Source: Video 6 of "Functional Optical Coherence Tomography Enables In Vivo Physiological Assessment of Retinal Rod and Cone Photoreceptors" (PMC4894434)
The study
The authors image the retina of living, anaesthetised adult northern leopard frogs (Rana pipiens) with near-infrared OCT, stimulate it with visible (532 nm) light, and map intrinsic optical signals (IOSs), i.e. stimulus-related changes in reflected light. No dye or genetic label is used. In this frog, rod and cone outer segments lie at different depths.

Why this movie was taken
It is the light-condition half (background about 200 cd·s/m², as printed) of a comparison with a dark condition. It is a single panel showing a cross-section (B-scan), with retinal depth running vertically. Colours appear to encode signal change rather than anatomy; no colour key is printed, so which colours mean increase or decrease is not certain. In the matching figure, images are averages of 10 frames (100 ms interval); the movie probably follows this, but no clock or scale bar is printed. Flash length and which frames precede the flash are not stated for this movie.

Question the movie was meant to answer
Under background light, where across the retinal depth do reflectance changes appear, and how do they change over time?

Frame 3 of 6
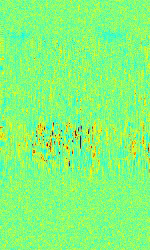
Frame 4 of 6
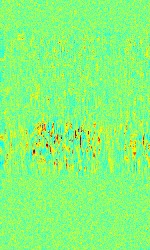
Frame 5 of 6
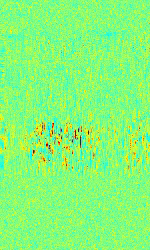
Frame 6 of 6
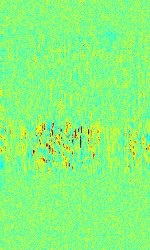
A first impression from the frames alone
Abrupt, site-specific optical change that holds a plateau with no recovery. Frames: strong change is present in frame 3, and many sites keep their place and sign through frame 6. The earlier notes measured a quiet band in frames 1-2 and overall strength within a few percent afterwards. Knowledge: rod outer segments in other amphibian work shorten within tens of milliseconds and relax over seconds. Inference: a fast deformation that outlasts the recording fits better than slow swelling. A single speckle displacement at the flash would also persist, so the cause is open. The map interval is not printed.

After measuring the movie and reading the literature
Light-evoked retinal change steps up and persists
In one recording made under background light, the fine reflection pattern of the frog photoreceptor layer changes within one movie map and keeps its overall strength for the rest of the short clip, which is the sustained flash response the paper already describes.

Missing tests first: Movie 6 comes without raw scans, a no-flash partner or a recovery period, so the cause of its change cannot be proved from it.

What is seen is solid. After two quiet maps the photoreceptor band changes abruptly, its signal spread rising from about 0.06 to 0.165 and then staying within about 4%. Of 314 strong sites, 277-298 keep their sign in the later maps, and selecting sites from the last map instead gives 323-336 of 353. Two limits apply. Only 45-54% of the first sites stay above threshold, and maps agree less (0.50-0.69) than noise alone would allow (about 0.87). Site strengths therefore reshuffle, without a progressive trend. Among the few strong decreases, 25 of 30 keep sign.

The onset recurs at the same map in 4 of 4 other flash-map movies opened. A plateau appears in 3 of 4; the 500 ms flash goes against it, growing and re-patterning.

A greyscale series already decoded in the sandbox, presumed to be registered Movie 9, offers the nearest registration test. Across its presumed flash, outer-segment similarity falls to 0.59, below all 40 overlapping null windows, while inner retina stays ordinary at 0.912. A rigid slip large enough to do this would pull inner retina down to about 0.62. Shorter averaging does show a partial, largely temporary inner-retina dip at that time, so some eye motion may accompany the response.

The best reading is a real flash-driven change in outer segments. Mechanical deformation is inferred. In the greyscale series the outer segments shift by 0.18 pixel axially, exceeding 0 of 40 nulls' reach, with almost no shift in neighbouring bands. The two-image Movie 7 pair did not repeat that shift. Shortening, swelling and scattering cannot be told apart, and persistence is a weak argument because Figure 6 indicates 100 ms maps, hence about 0.4 s after the flash.

The source paper already says outer-retina signals changed sharply 'and then sustained at their peak values'. It plots this in Figure 5d4-d5, shows sustained and recovering pixels in Figure 4, gives a no-flash control in Figure 3a1 and suggests photoreceptor displacement. Figure 3c declines over 4 s, so the plateau is not permanent. Figure 7b rises slowly after its step. Only the later time course under background light is left unplotted. Reviews and later work opened here describe transient outer-segment deformation in frog and fast, slowly recovering rod contraction in mammals. The finding is real but ordinary, so interest is low.

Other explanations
1. Whole-frame slip at the flash: about 5% for Movie 6, where it cannot be tested directly. In the greyscale series it fails: a 1 px axial slip that lowers outer-segment correlation to 0.58 would lower inner retina to 0.62, but inner retina was 0.912. Against this: in 100 ms detail inner-retina correlation to the reference does dip (0.87 to 0.73 in frames 99-110) before a partial rebound to 0.80, so transient whole-eye motion may add to it.
2. Slow drift or ordinary speckle decorrelation: below 5% for the step. Control panel Fig. 3a1 shows no fast signal, slow change after about 2.5 s. It probably contributes to map-to-map reshuffling.
3. Baseline self-reference making frames 1-2 quieter: minor. Background rises about 12%, the band about 170%.
4. Non-mechanical scattering change (G-protein binding and release, one of the authors' proposals) or swelling as main cause: about 28%. Slow swelling alone fits the onset poorly, though the paper plots slow-rising pixels (Fig. 4d2, d4).
5. Display or encoding artefact: below 3%; would not pick one depth band.

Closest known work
PMC4894434 (source, opened): nearest; same sharp, sustained, mixed-sign outer-segment response. Left over: persistence of the response past 0.1 s under background light, shown in Movie 6 but not described or plotted.
PMC9013890 (opened, passages): review summarising frog rod outer-segment shrinkage, transient phototropic change seen by functional OCT, deformation before the ERG a-wave, and transient 100-200 nm shortening in Xenopus rods. Same tissue class, direct length or position readouts.
PMC12775420 (opened, passages): fast contraction of rodent and human rod outer segments, recovering more slowly in rodents. Same fast-then-persistent logic; phase OCT, mammals.
PMC4428573, PMC3809571, PMC5946809: tried, not readable; known only through PMC9013890.
PMC11186825: search abstract only, not opened.

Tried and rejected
Sub-pixel realignment of post-flash maps: gain at most 0.03. 
Two-image pair s8: outer-segment correlation 0.61, inner-segment band 0.90, inner layers 0.79; tile shifts mostly 0.2 px or less, largest 0.38, without pattern, so it does not demonstrate phototropic motion. Its outer-segment axial shift was 0.04 px, smaller than the 0.10 px of inner layers, which does not repeat the 0.18 px shift in the greyscale series.
Depth profile of the step in the greyscale series: above every one of 7 null steps at y 110-160 only by 6-20%, and not at y 100-110; the longer-window test was clearer. 
Five-frame step detector: noisy, top value at frame 100 only slightly above others. 
The series has only 115 distinct images in 247, so onset finer than several frames was not attempted. 
Recovery and rod/cone assignment: not testable in Movie 6.

